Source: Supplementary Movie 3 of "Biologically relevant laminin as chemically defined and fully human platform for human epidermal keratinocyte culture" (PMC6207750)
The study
The authors culture primary keratinocytes, isolated from donated adult human skin, on recombinant human laminins in a serum-free, chemically defined medium (KGM-CD). They compare these cultures with the conventional method, in which keratinocytes grow on irradiated mouse 3T3-J2 feeder fibroblasts.

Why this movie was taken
It is part of a comparison of how keratinocytes migrate on different laminins. Movies 1 and 2 follow single cells on LN-421 and LN-511; this one follows a colony on LN-421. No feeder cells are used in the laminin cultures. There is one greyscale view, apparently transmitted light, with no fluorescent marker mentioned. The view seems to be stitched from a grid of tiles, so straight seams and brightness steps are probably imaging artefacts; blocky, pixelated tiles are probably file or compression artefacts. No clock or scale bar is visible in the frames supplied, and the frame interval, total duration and passage are not stated. The file has 570 frames, of which only about 127 are distinct, so many repeat.

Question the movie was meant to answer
How do keratinocytes in a colony on LN-421 move over time, individually and as a group?

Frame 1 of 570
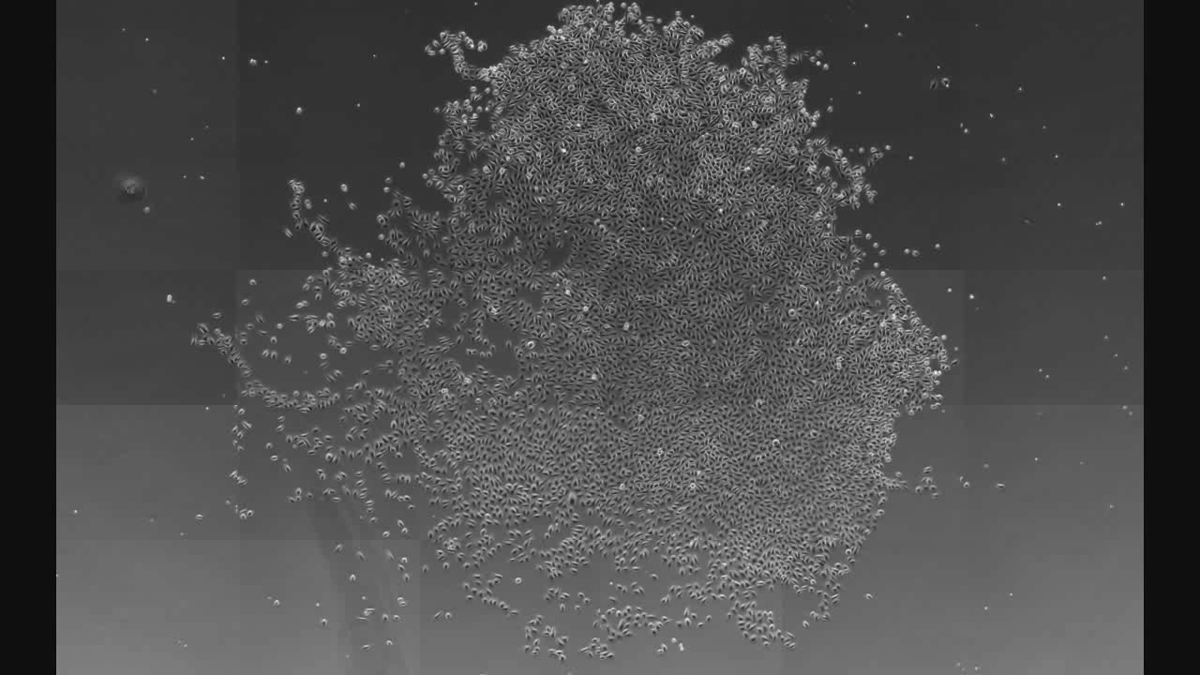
The system is a colony of adult human epidermal keratinocytes attached to LN-421, the α4β2γ1 laminin, without feeder cells. Keratinocytes normally grip basement-membrane laminin through integrins, chiefly α3β1 and α6β4. They crawl by extending actin-driven lamellipodia, making new adhesions and releasing old ones, while cadherin and desmosome contacts tie neighbours together. They also secrete their own LN-332, so the coating may not be the only matrix they feel. The movie asks how far cells in a colony move independently and how far as a group.

The colony already holds thousands of cells. Its core is a packed population of small, spindle-to-oval cells with individually distinct outlines, so they are crowded but not obviously sealed into a flat, differentiated sheet. Cohesion varies around the margin: one side has a fairly compact edge, while the opposite flank breaks into single cells, small clusters and files, including a curved chain bordering a sparsely populated area. Those files probably reflect cells following or clinging to one another, though one frame cannot show whether they are advancing, retracting or left behind. Scattered bright, rounded cells could be dividing, weakly attached or dying. Open substrate surrounds the colony, leaving room to spread.

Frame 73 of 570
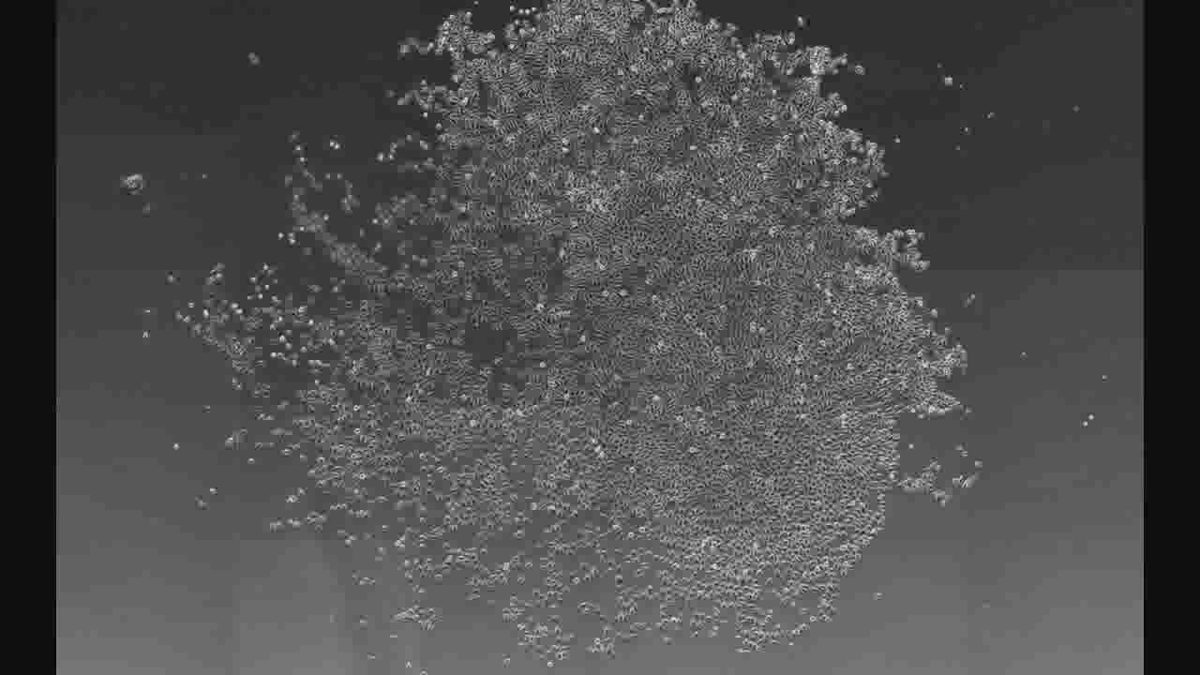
The colony is spreading unevenly while its cells keep rearranging. Along the upper right margin, clusters that began as ragged projections advance into open substrate and broaden as more cells occupy the space behind them. A debris-like mark on the substrate barely moves, so stage drift does not explain this. The compact lower right edge gains little, but a short string of cells just outside it thickens into a branched cluster, stays tethered or close to the edge, and picks up singles as its tip reaches further out.

On the loose flank, the curved chain loses its shape and cells become scattered across the area it bordered, so that file was a transient arrangement. Cells also fill in below it. A thin patch between this flank and the core empties further early on, then begins to refill. Neighbour contacts there are probably weak and short-lived.

In the first half of the interval the packed core itself drifts outward, most clearly toward the loose flank, by about a third of a cell spacing between successive images. Cells some ten spacings apart tend to share a direction, so even crowded cells travel in loose streams. Crowding, leading-edge lamellipodial traction and division could all contribute, but divisions cannot be resolved, and compression blurs the later flow.

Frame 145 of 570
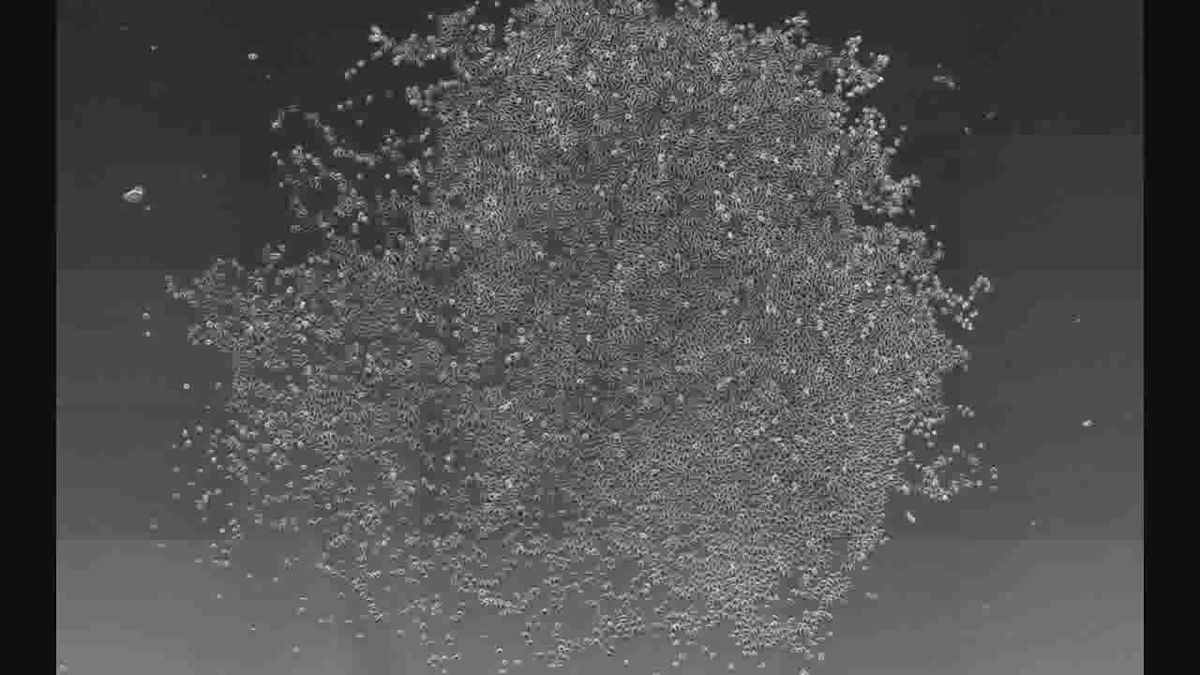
The colony is closing an internal gap while still spreading outward. The sparse patch between the loose flank and the core breaks into smaller openings and is largely filled by the end. This occurs progressively and from several sides, so cells probably crawl into free laminin individually, with crowding behind them helping; no smooth, contracting rim suggests an actin purse-string. Division may add cells, but is unresolved.

The loose flank becomes more continuous with the core, yet its outer cells disperse further down and outward as singles and small groups. Above it, the remaining file breaks up early and the area stays sparsely occupied, so cells that can fill one gap do not fill every space equally. Contacts there probably remain labile enough to separate and re-form.

On the opposite side, small clusters push outward. The branched cluster outside the lower right edge sends its tip further out, and late in the interval more cells appear between it and the colony, turning a tethered string into a loose fringe. The compact edge beneath it barely advances, so margin behaviour remains local rather than one uniform front.

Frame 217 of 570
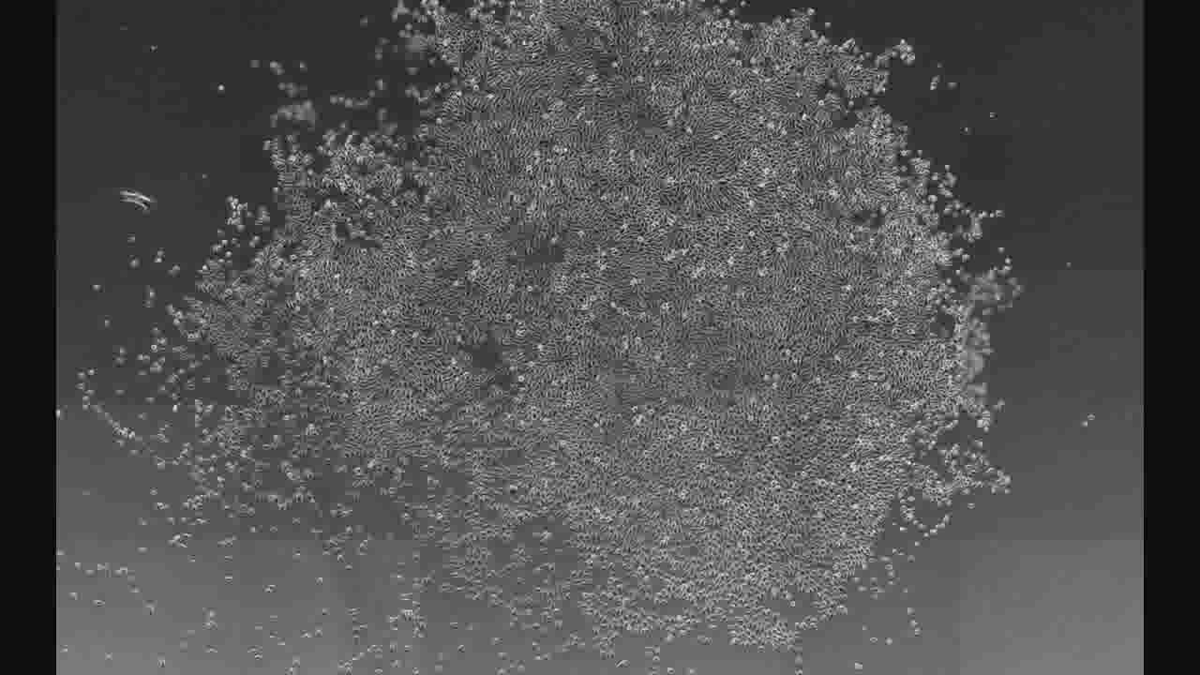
The colony's cells are redistributing into free space, and gaps open behind them even as others fill. The sparse notch above the loose flank now becomes occupied: scattered files and clusters thicken, and the packed population advances among them, leaving small holes that shrink. This looks like crawling cells colonising laminin from several sides while followers consolidate the space. Division probably contributes but cannot be resolved.

Small openings meanwhile appear within the packed population beside the flank. Outward-moving neighbours probably pull apart faster than others replace them, though local cell loss is possible. Gap closure is therefore reversible, and the colony behaves more like a fluid crowd than a sealed sheet.

Below the flank, cells thin out and spread far onto open substrate as singles and loose files, so dispersal continues alongside packing. On the opposite side, clusters extend modestly and an indentation between them fills. The packed lower edge still advances little, but it is no longer bare outside: the fringe at its upper end thickens and hangs lower, and singles and a small ring of cells now occupy the substrate beside it. They could have come from the edge or from the fringe.

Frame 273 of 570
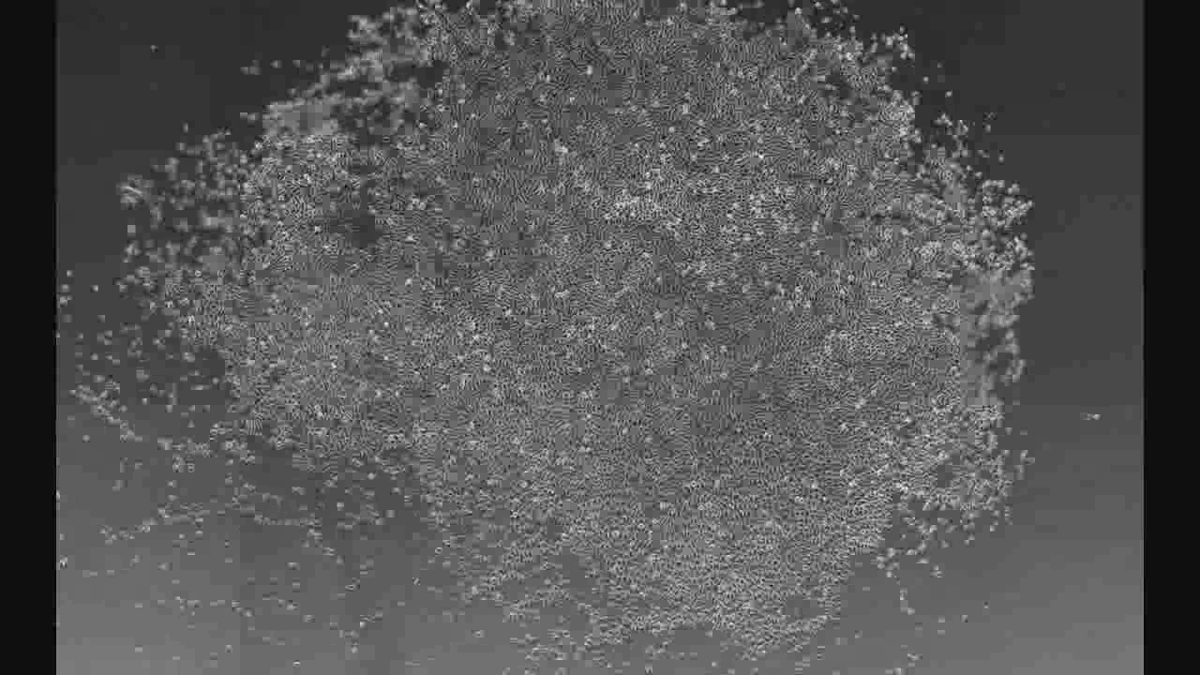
The loose flank is advancing as a group, with mobile single cells ahead of it and consolidation behind. The openings beside the core close early in the interval, which confirms that such gaps are transient. Above them, scattered clusters condense into a dense tongue that pushes outward. Cells then bridge from its tip to the core, enclosing parts of the notch instead of filling it evenly from its base, and another opening appears at the tongue's root. Traction by outer cells probably outpaces replacement there, though local loss is possible.

Dispersed cells beyond the tongue reach the stationary debris mark late on, so this is real outward migration. Below the flank, a sparse zone widens as its edge becomes more compact. Its cells may have joined the flank or dispersed, but blocky tiles hide their paths.

The opposite margin also advances, its clusters merging into a broader fringe. The packed lower edge barely moves, but singles and small clusters scatter further over the substrate beyond it. Division could supply some of these cells but remains unresolved.

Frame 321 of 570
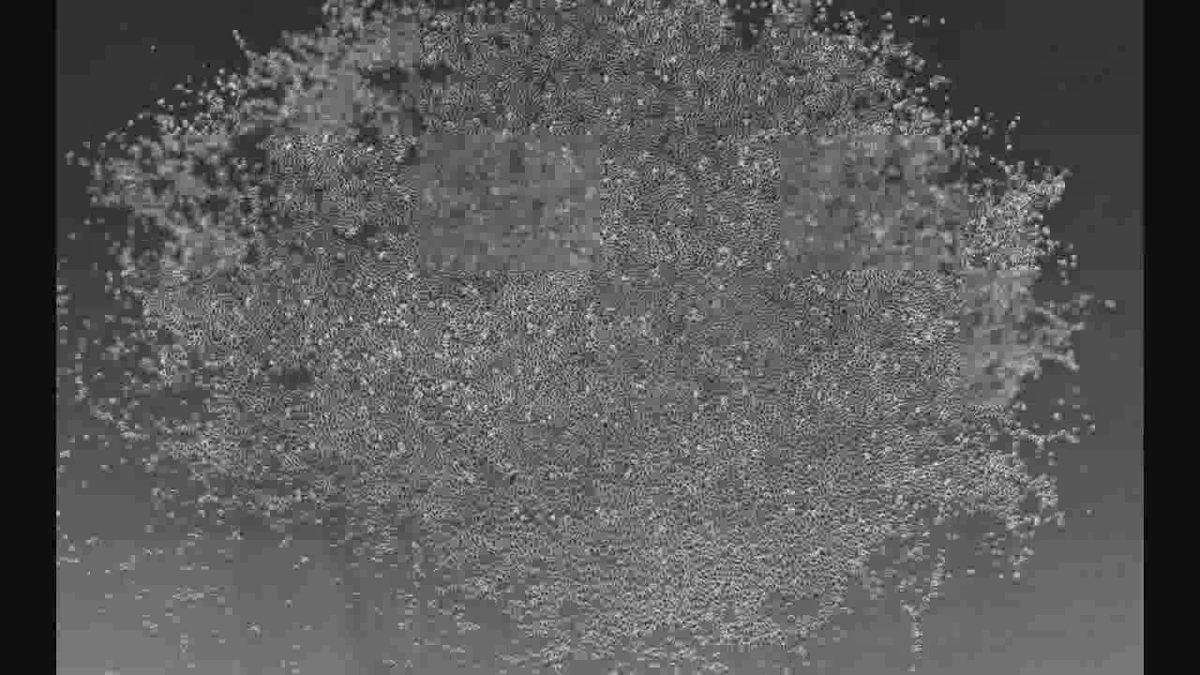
The colony is converting scattered outriders into packed territory while new cells move ahead of them. On the loose flank, the dense population advances among cells already dispersed there, and outer singles and clusters surround and then pass the stationary debris mark. Traction by these cells, with crowding and possibly division behind them, could drive this stepwise spread.

The opening at the tongue's root breaks up and mostly fills by mid-interval, supporting redistribution over a lasting wound. Late on, another small gap appears lower in the same flank, and sparse spaces separate the clustered outer cells from the packed population above it. Outer cells probably still outrun their replacements, though local loss is possible. The widened zone below the flank is also partly recolonised, so that retreat was temporary.

The opposite margin sends projections out nearly to its own debris mark. From its lower part, clusters and loose files thicken downward alongside the compact lower edge. The packed edge itself still gains little, so the ground beside it is being colonised mainly from its flank rather than by the edge marching forward.

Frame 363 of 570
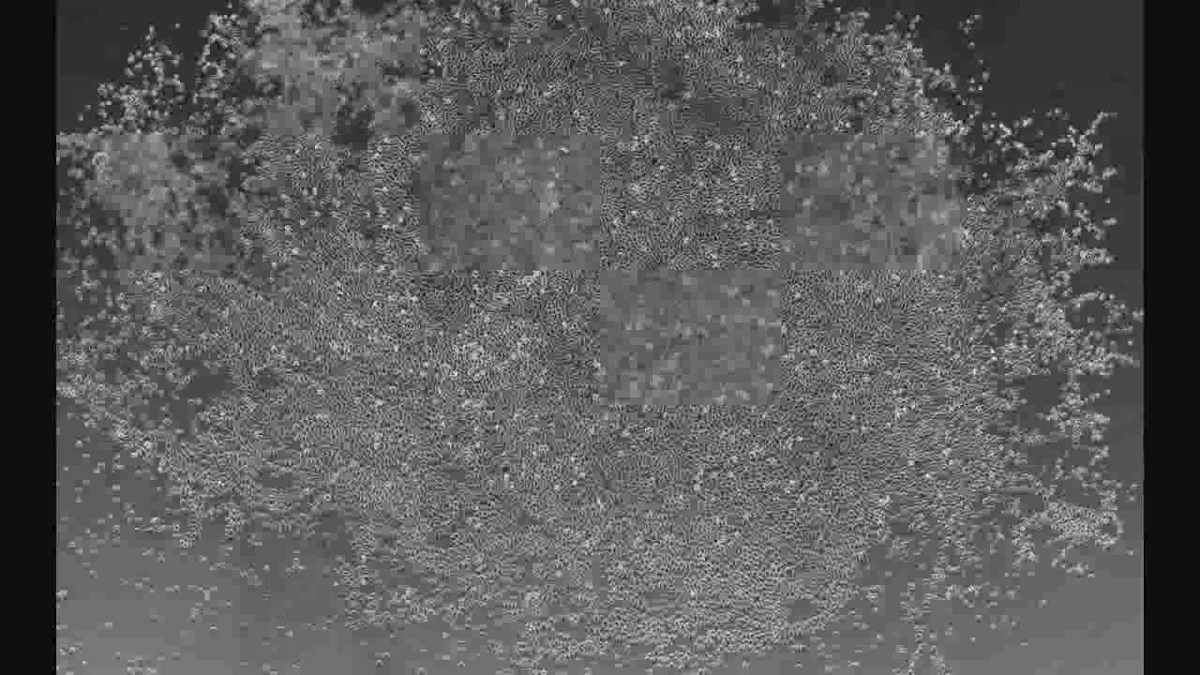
The colony is spreading faster at its flanks than it can keep them filled, so its margin is becoming more porous. On the loose flank, the clustered outriders move outward and a cleft opens between them and the packed population by mid-interval. Cells from both sides then scatter into the cleft and narrow it, while another hole opens higher in the packed flank and persists. The lower gap also shifts and reshapes without closing. Leading cells are probably pulling away from weakly held neighbours, although local cell loss remains possible. Late in the interval, where cells are resolved behind and below these gaps, the packed population streams toward the loose flank together, so followers move as a group rather than only diffusing into gaps.

The opposite margin makes its largest advance so far, passing its debris mark. It loosens into branching files and clusters with bare laminin between them, so neighbours often travel together without forming a continuous sheet. Below the loose flank, packed cells reoccupy more of the sparse zone. Beside the compact lower edge, files and clusters now cover over half the ground, although the edge keeps its outline behind a bare cleft. Outriders now reach the edge of view, so spread there will be underestimated.

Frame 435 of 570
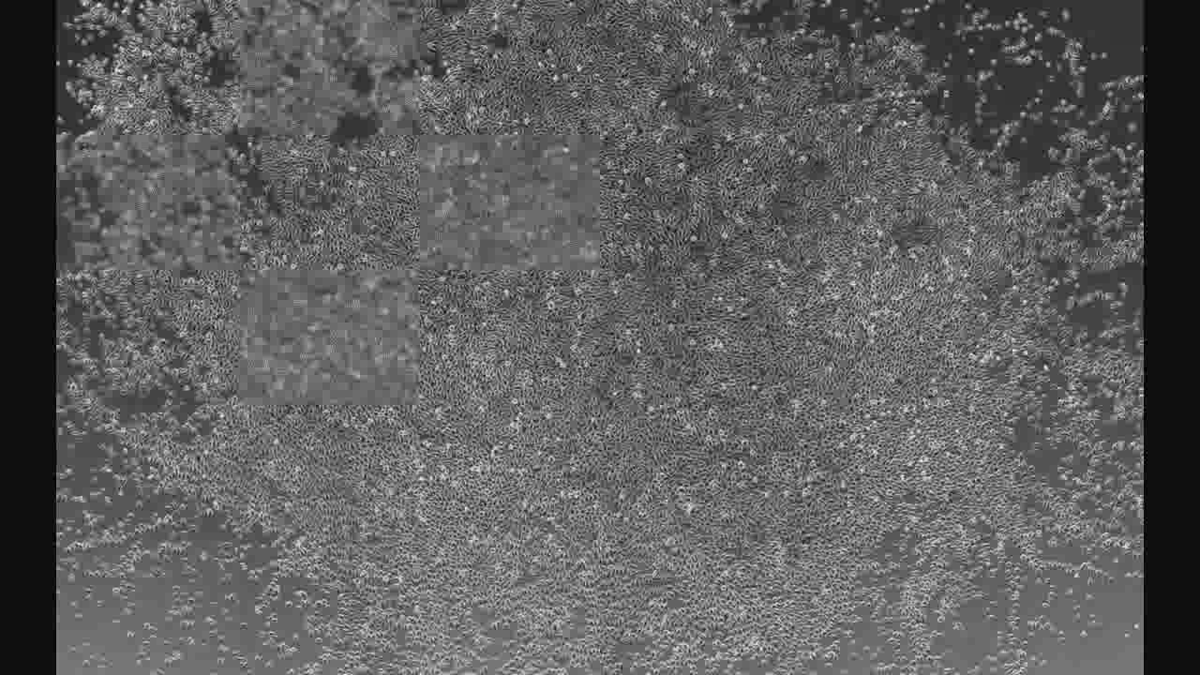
The colony's opposite margin is consolidating: the packed population advances into the branching fringe, whose leading cells reach the edge of view early on. Files thicken and join across bare laminin, and many holes between them shrink, though others remain as enclosed pockets. Outriders therefore become part of the dense population while more singles and short files scatter into the open area above them.

Behind these margins, packed cells stream outward in opposite directions on the two sides. On the loose side they move by roughly two-thirds of a cell spacing between successive images, with neighbours many spacings apart sharing a direction, while the centre moves slowly. Crowding, traction and unresolved division could all feed this flow.

The compact lower edge loses its outline. Files and clusters outside it thicken to the bottom of the view, and the bare cleft between them and the edge fills, so the edge is absorbed into a wider population more than it breaks up.

The loose flank remains porous: scattered cells occupy more ground below it, but gaps persist within and beside it. A small sparse patch becomes visible late inside the newly packed opposite side; blocky tiles hide its onset, and local separation, cell flattening or loss could explain it.

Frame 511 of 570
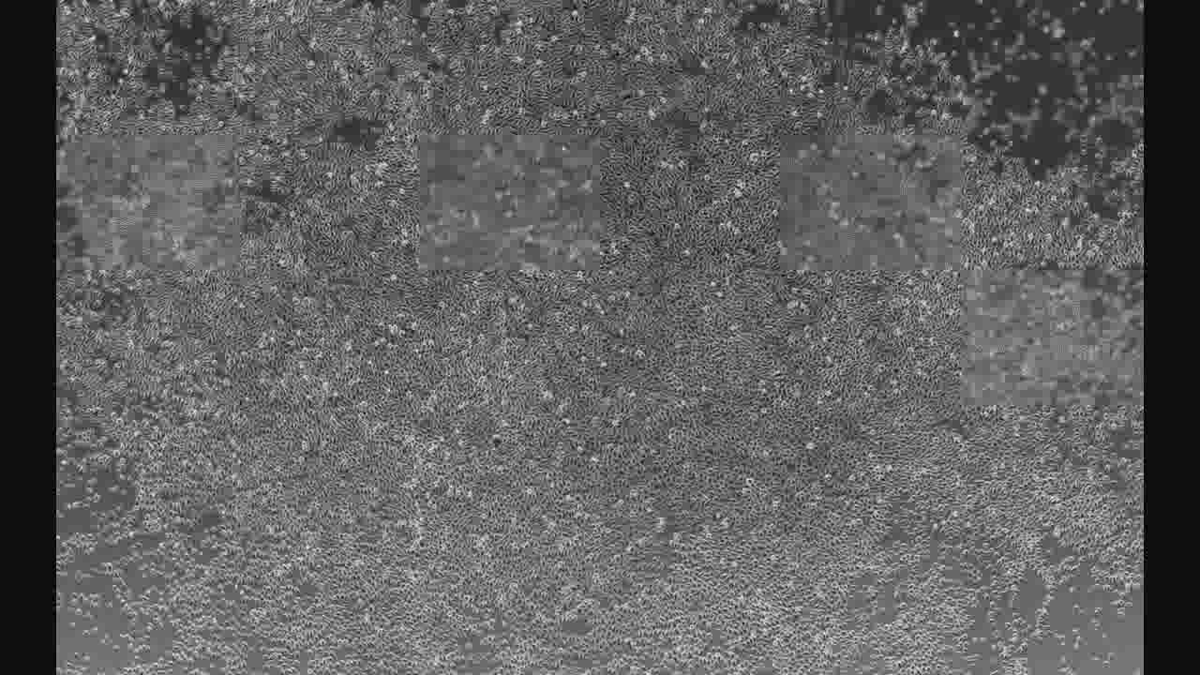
The colony is now merging into a nearly continuous dense population over much of the view. Packed cells keep streaming outward on both sides, fastest toward the loose flank, and fill space behind and between the outriders. On the loose flank, the lower gap breaks into small pockets and is mostly occupied by the end, and the sparse zone below it fills. On the opposite side, the packed population reaches the edge of view, while cells thicken along the former compact lower edge. Collective crawling, crowding and unresolved division could all contribute.

Streaming together does not fix neighbours in place. A hole higher in the loose flank enlarges early, then fragments and shrinks without fully closing, while another near it is open late. The upper part of the opposite margin becomes more ragged, with bare laminin between its clusters and almost no net gain of ground, so advance stalls or reverses locally; outward traction or local loss could explain this. Blocky tiles hide the fate of the small patch inside that side.

Where resolved, cells in dense areas remain small and distinct, with no obvious broad flattening that would suggest differentiation.

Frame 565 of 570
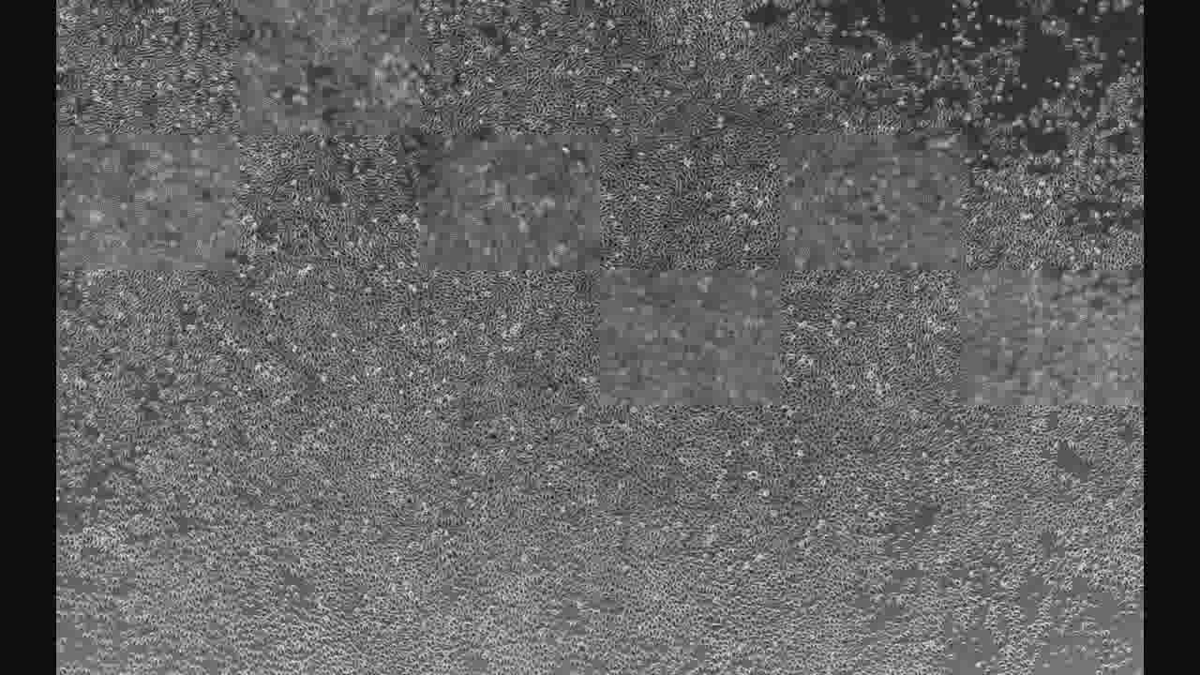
The colony is approaching confluence, yet its cells still open gaps as they fill others. The loose flank's higher hole shrinks until cells occupy most of it by the end, and most of the bare area at its lower outer edge also fills. Small pockets keep appearing, shifting and closing within that flank, so contacts are probably still labile, although local cell loss could open some of them.

Below the former compact edge, separate files thicken and join into packed territory, leaving enclosed holes, two of them distinct late on. The upper opposite margin lags: singles and clusters scatter into its bare laminin and subdivide it, but a dense front does not yet follow.

Near-confluence has not stopped movement. Dense cells still stream outward from a slow centre, toward both sides and the bottom, at up to about two-thirds of a cell spacing between successive images, and cells some twenty spacings apart still tend to share a direction. Confluent human keratinocytes can migrate collectively without a wound edge (PMC6131553), so such flow is plausible here, though crowding from division could also drive it.

Group spread therefore combines two behaviours: loosely independent crawling at the margin and coordinated streaming of the packed cells behind it. Individual paths remain unresolved at this scale.

